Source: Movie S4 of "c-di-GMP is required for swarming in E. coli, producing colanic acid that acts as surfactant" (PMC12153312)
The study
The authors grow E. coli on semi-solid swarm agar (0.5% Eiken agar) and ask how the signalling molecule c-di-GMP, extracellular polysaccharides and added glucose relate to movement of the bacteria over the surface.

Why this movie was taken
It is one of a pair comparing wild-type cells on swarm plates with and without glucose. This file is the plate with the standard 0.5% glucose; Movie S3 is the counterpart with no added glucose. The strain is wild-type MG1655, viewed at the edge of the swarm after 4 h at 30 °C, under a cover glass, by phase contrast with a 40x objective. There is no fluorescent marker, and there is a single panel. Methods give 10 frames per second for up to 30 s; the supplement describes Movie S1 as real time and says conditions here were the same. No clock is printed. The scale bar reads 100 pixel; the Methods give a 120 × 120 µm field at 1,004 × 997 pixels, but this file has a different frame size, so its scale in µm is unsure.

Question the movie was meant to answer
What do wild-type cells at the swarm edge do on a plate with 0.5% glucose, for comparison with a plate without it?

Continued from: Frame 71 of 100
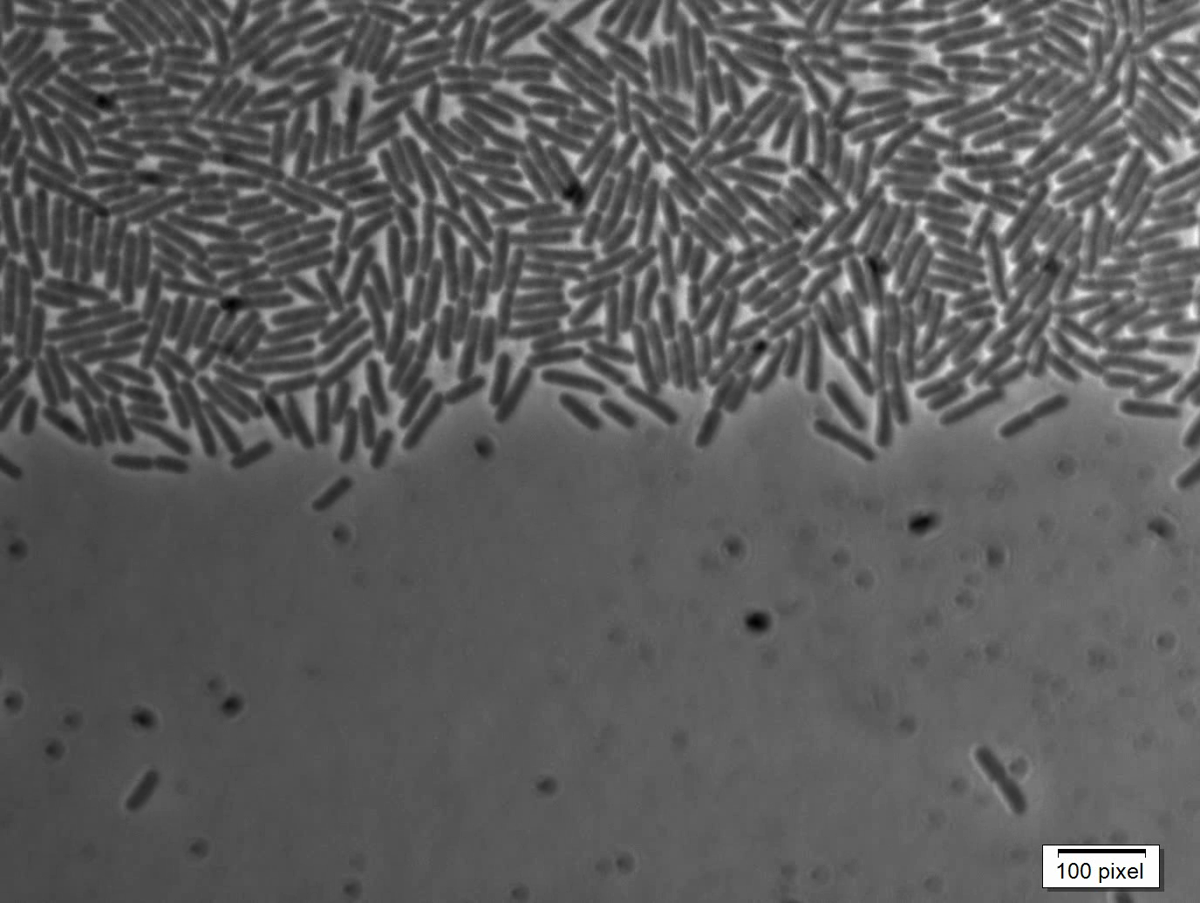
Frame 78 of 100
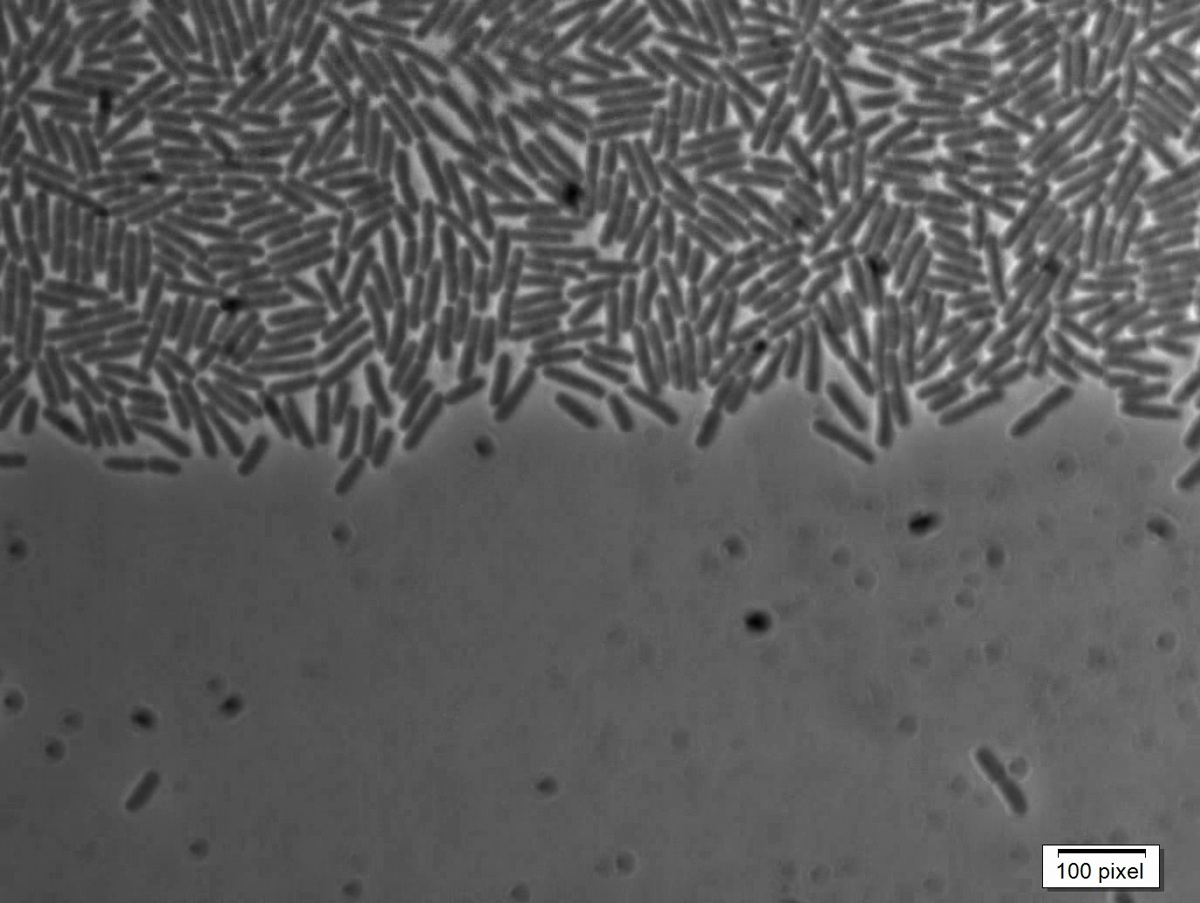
The lone rod just ahead of the front has moved back to the sheet, reversing its earlier outward excursion. Over about 0.7 s it stays put at first, then within roughly 0.2 s turns by 15–20° and shifts about half a cell length inward, so its inner end meets a margin rod. Flagellar thrust is probably responsible, though capillary attraction between nearby wet cells could also pull it in.

Other margin cells show the same brief releases without escape: the rod nearest it swings back by about 30° during that burst, and a short rod farther along flips by about 30° in a tenth of a second. Rods between them barely move, so thrust by individual cells still fits better than shared flow.

Deeper in, swimmers open a channel between slanted rods and assemble a sideways stack. The gap two cell lengths behind the margin, open until now, largely closes as upright rods lean into it, so held cells there are not permanently immobile. The front still does not advance.

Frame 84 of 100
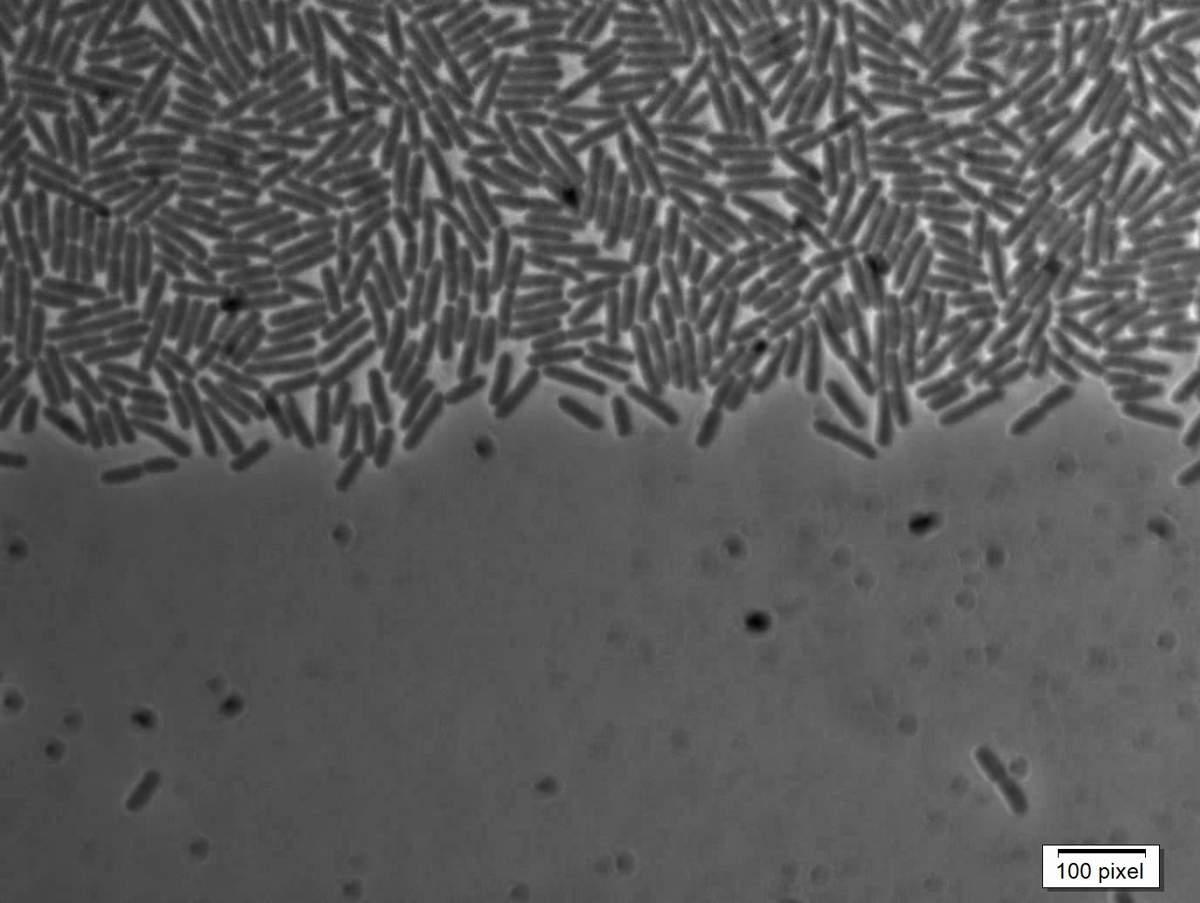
Swimming cells five or six cell lengths behind the front draw a loose fan into a close-packed raft. Over about 0.6 s, slanted rods around a liquid gap slide and straighten into a tight upright stack, and the gap shrinks but does not vanish. The channel seen earlier also loses its shape as rods rearrange across it. A sideways stack assembles nearby in the first half and then starts to fray, so rafts form and dissolve side by side; flagellar thrust with alignment on collision remains the likely cause.

The rods between this turnover and the margin mostly keep their partners and angles.

At the margin, the constricted rod swings by 15–20° early on, both halves together, and then holds, while a short rod beside it pivots by 20–25° toward the line of the front. Another short rod farther along turns about 15° more upright. All stay in place, as weakly confined cells would, though a single adhesive contact could also permit this. The isolated rods well ahead stay still, and the front does not advance.

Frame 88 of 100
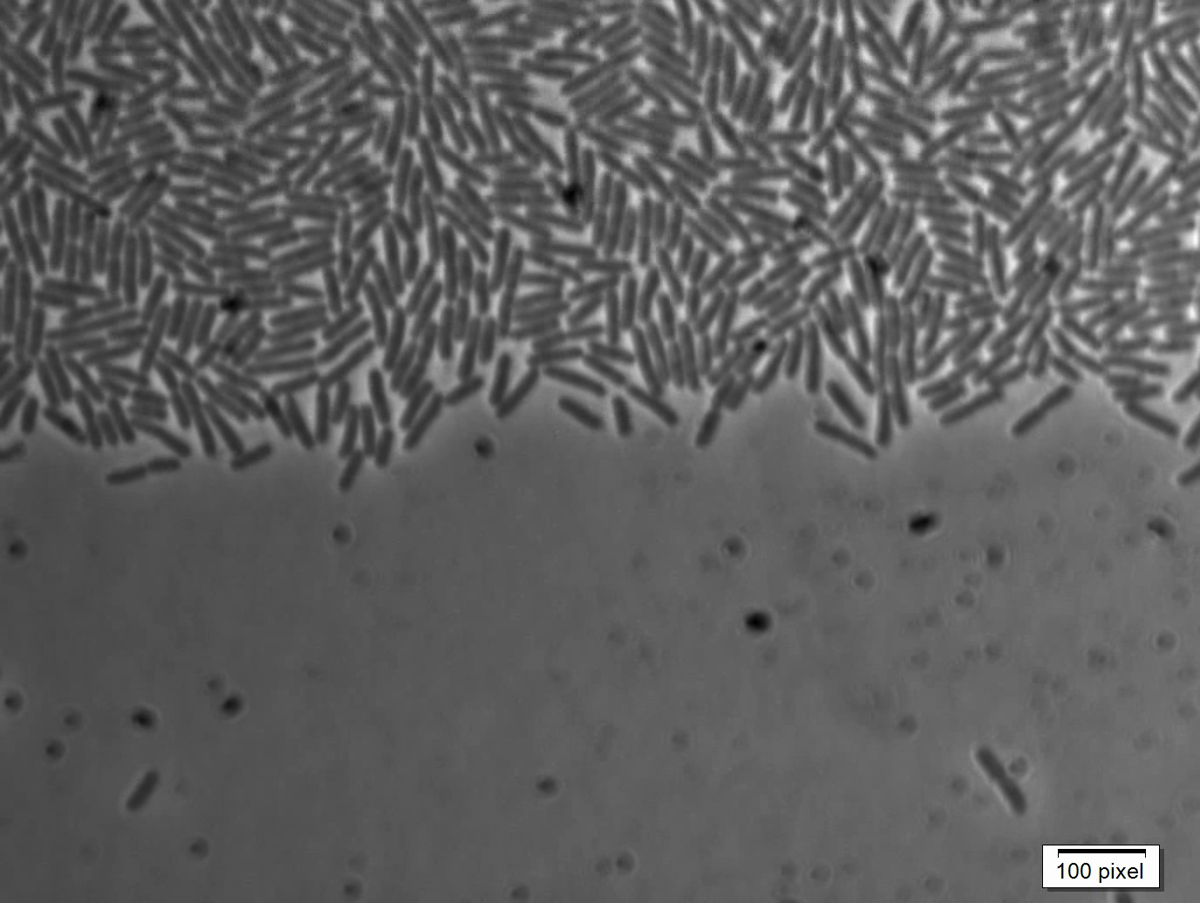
Swimming cells deeper in the sheet keep rebuilding rafts around one that persists. Over about 0.4 s, the tight upright stack assembled earlier, some five cell lengths behind the front, keeps most of its members and angle. Just behind it, sideways rods scatter, an upright-to-slanted group takes the place of a neighbouring sideways stack, and a liquid gap opens in the last tenth of a second. Once packed side by side, the rods probably share contacts that resist the push of swimmers still turning over behind them. Raft lifetime therefore varies locally, more than constant dissolving and re-forming would suggest.

At the margin, a short rod swings by roughly 15–20° toward the line of the front, while another some distance along tilts by a similar amount away from it. Both stay at their sites and most rods between them barely move, which again favours individual flagellar thrust over shared flow, although a single adhesive contact could also permit pivoting. The isolated rods well ahead stay still, and the front does not advance.

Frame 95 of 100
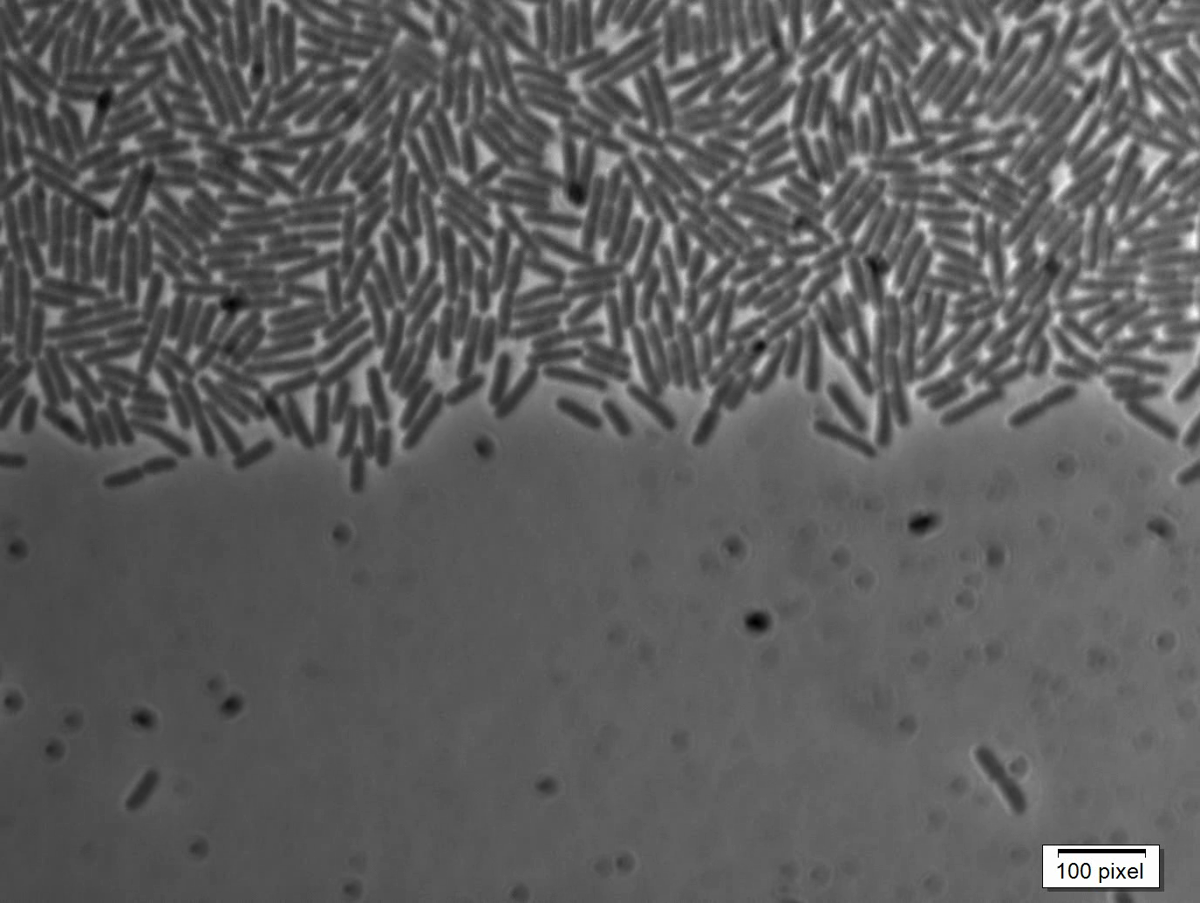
Swimming cells' turnover now reaches well into the held band along one stretch, while the band on either side stays largely packed. Over about 0.7 s, an upright stack three to four cell lengths behind the margin loses rods from one flank. These rods splay apart, opening a liquid gap nearer the margin about 0.2-0.3 s in, and slanted and upright rods close it by about 0.5 s. The other flank stays roughly aligned, so a raft seems to come apart from an exposed side rather than all at once, probably because its edge rods have fewer neighbours bracing them. Such quick opening and refilling argues against permanent adhesion here, though not elsewhere.

At the margin just ahead, a short rod tilts by about 20° during the same early phase and holds its new angle. The rod that had been alone ahead of the front, now touching the sheet, swings about 20-25° to nearly upright in a single late step. Neither escapes, the isolated rods well ahead stay still, and the front does not advance.

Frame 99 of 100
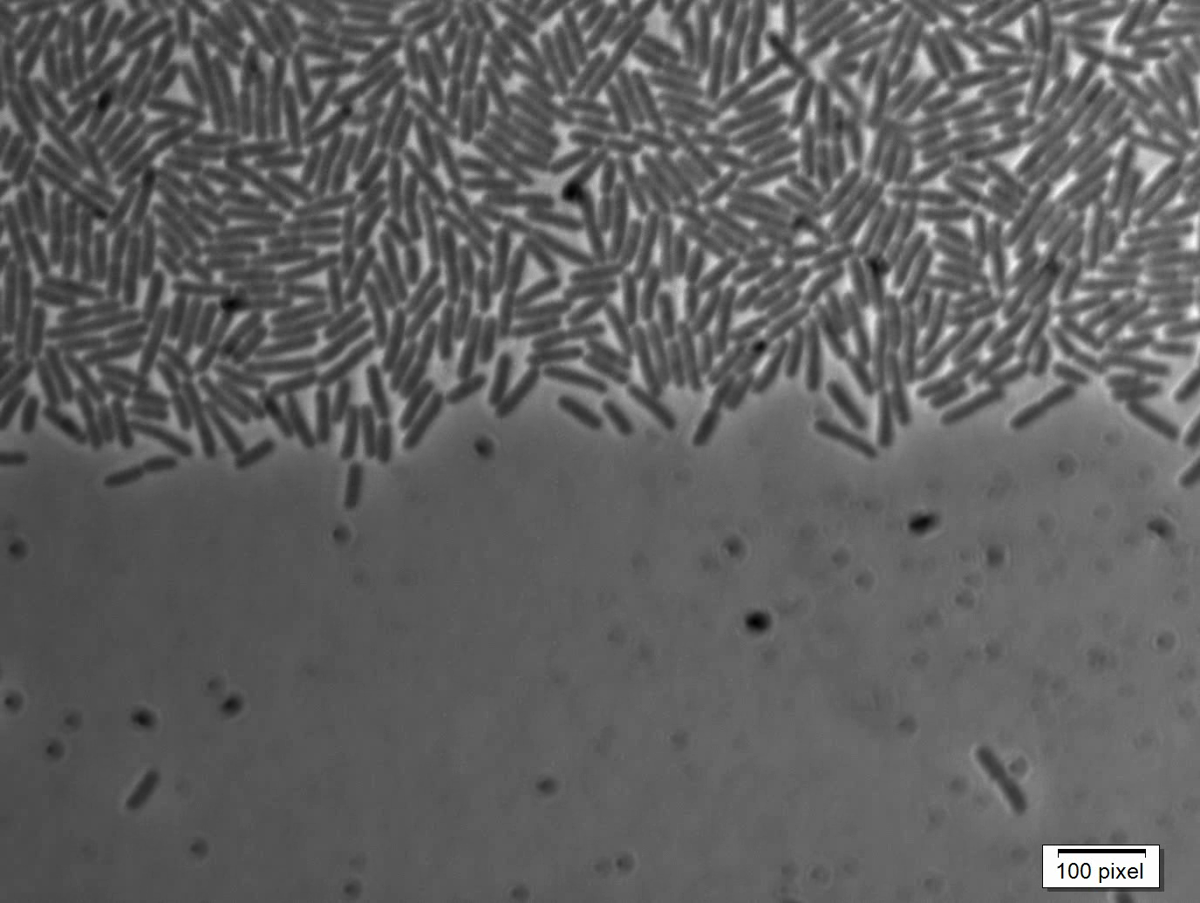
The rod that had rejoined the margin breaks free again, showing that its contact with the sheet was reversible. It stays nearly still for about 0.3 s, then in roughly a tenth of a second slips outward by about a third of a cell length, mostly along its own axis, opening a clear space behind it. Flagellar thrust that suddenly overcomes film tension or a weak contact probably explains this; a push from the cells behind seems less likely, since they barely move. Capillary attraction or adhesive polysaccharide did not hold this cell lastingly, though either could have delayed it.

About four cell lengths behind the front, an upright stack loosens as its rods separate and slanted neighbours move in. Deeper swimmers close one liquid gap and open another nearby. A triangular gap, re-formed where the earlier one broke open, is propped by its bordering rods, and most near-margin stacks persist, so crowding and friction still damp motion there. Over these ten seconds, then, cells on glucose remain motile inside the sheet without visibly advancing the front.

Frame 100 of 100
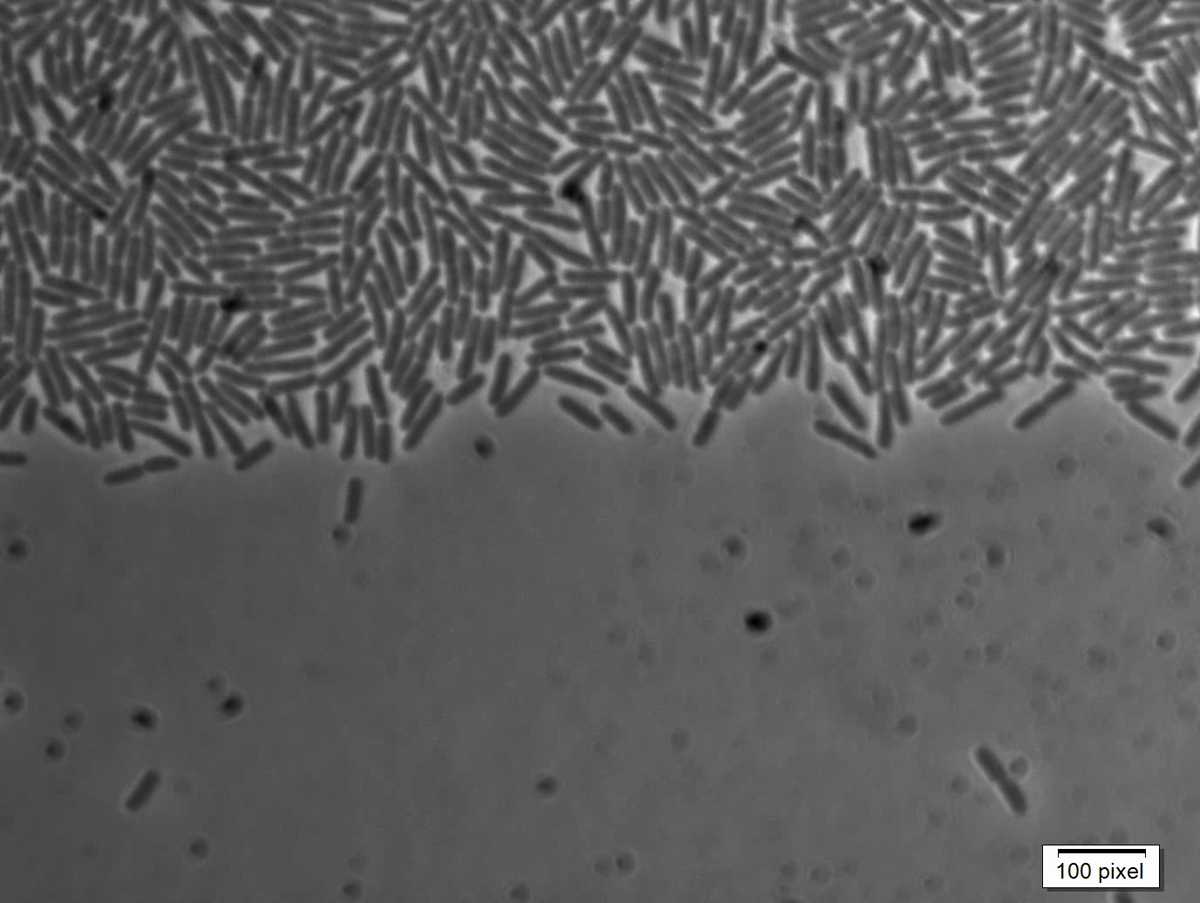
The escaped rod keeps moving outward, so its release from the sheet was not a single jerk. In about 0.1 s it slides just under another third of a cell length along its own axis, without turning. That is around two to three body lengths per second, allowing for possibly uneven frame spacing. It is slower than the roughly 30 µm/s, some six body lengths per second, of cells in other *E. coli* swarms (PMC7326100), as expected if flagella push the cell through a thin, draggy film. The margin cells behind it stay put, so neither a push from them nor shared outflow is a good explanation.

Deeper in, slanted, partly smeared rods become an upright stack, and a liquid channel opens between it and the upright file beside it. A smaller gap three to four cell lengths behind the margin widens slightly, while the re-formed triangular gap and most near-margin stacks persist.

The movie ends with motile cells behind a largely held edge that has not visibly advanced. Whether glucose, through polysaccharide or c-di-GMP, causes that holding cannot be judged from this plate alone.

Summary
Wild-type cells in the sheet interior swim throughout the roughly ten seconds (assuming 10 frames per second), but the swarm front does not visibly advance; its mean position shifts by about a tenth of a cell length at most. Several cell lengths behind it, rafts form, splay and dissolve within tenths of a second. This is too fast for growth and too locally varied for bulk flow, so flagellar thrust with collision-driven alignment is the likely cause, though flagella are unseen. A band about four or five cell lengths deep, thinner in places and deeper near one end, damps this motion, and many of its stacks keep their members from start to finish. The band is not sealed: gaps open within it at about 6.1 s and 9.0 s. Margin rods pivot in brief bursts without leaving. The nearest lone rod turns repeatedly in both directions, touches the sheet by 5.1 s, slides past a margin cell and comes free by 5.8 s, returns by 7.4 s and escapes by 9.8 s. Crowding, friction and a thinning film probably hold the edge; adhesive polysaccharide remains possible.

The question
With 0.5% glucose, wild-type cells reshuffle actively inside the sheet, while most edge cells stay at their sites, some pivoting. The movie answers the descriptive question clearly for this one field: frames 1, 29, 52, 78 and 100 show the interior reorganised each time against a nearly unchanged margin. Its frames are identical to those of Movie S1, so the two are not independent wild-type fields. The glucose-free companion, Movie S3, also shows cells swimming behind a held edge, with a similarly small front shift per ten seconds. Its held band is thinner, though: cell patterns lose half their similarity over ten frames at about three cell lengths from the edge, against about four here, and its edge cells rearrange more over 100 frames. That fits more holding with glucose, but one field per condition cannot establish it. Neither movie shows c-di-GMP, polysaccharide or flagella, so they cannot say why the edge holds. Ten seconds is also short for judging front advance, frame spacing may be uneven, and the cover glass may alter the liquid film.

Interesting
1. The lone rod near the front moves in bursts, whereas the two rods far ahead stay still (frames 1–100). Sparse cells stuck ahead of the edge are also known in other *E. coli* swarms (PMC7326100). Perhaps the liquid film thins with distance, or the far cells are dead or lack working flagella. The difference is clear, but the cause is uncertain with three cells. Film thickness could be mapped, and flagella and viability stained.

2. Some rafts persist for the whole movie while others dissolve nearby (frames 1 and 100). Neighbour bracing could stabilise them, or polysaccharide could bind them. Persistence is fairly certain. Track raft lifetime against packing density in wild type, polysaccharide mutants and paralysed-flagella cells, with and without glucose.

3. Two constricted margin cells, or pairs just divided, pivot with their halves together. The one near the lone rod swings back and forth, ends up tilted about 40° from its early angle on the other side of parallel to the front, and keeps a slight bend at the constriction, under about 10°, from about frame 70 on. A flexible septal joint might let the two halves push differently. I am only moderately sure they remain joined. Membrane and flagellar labelling at higher magnification would test this.

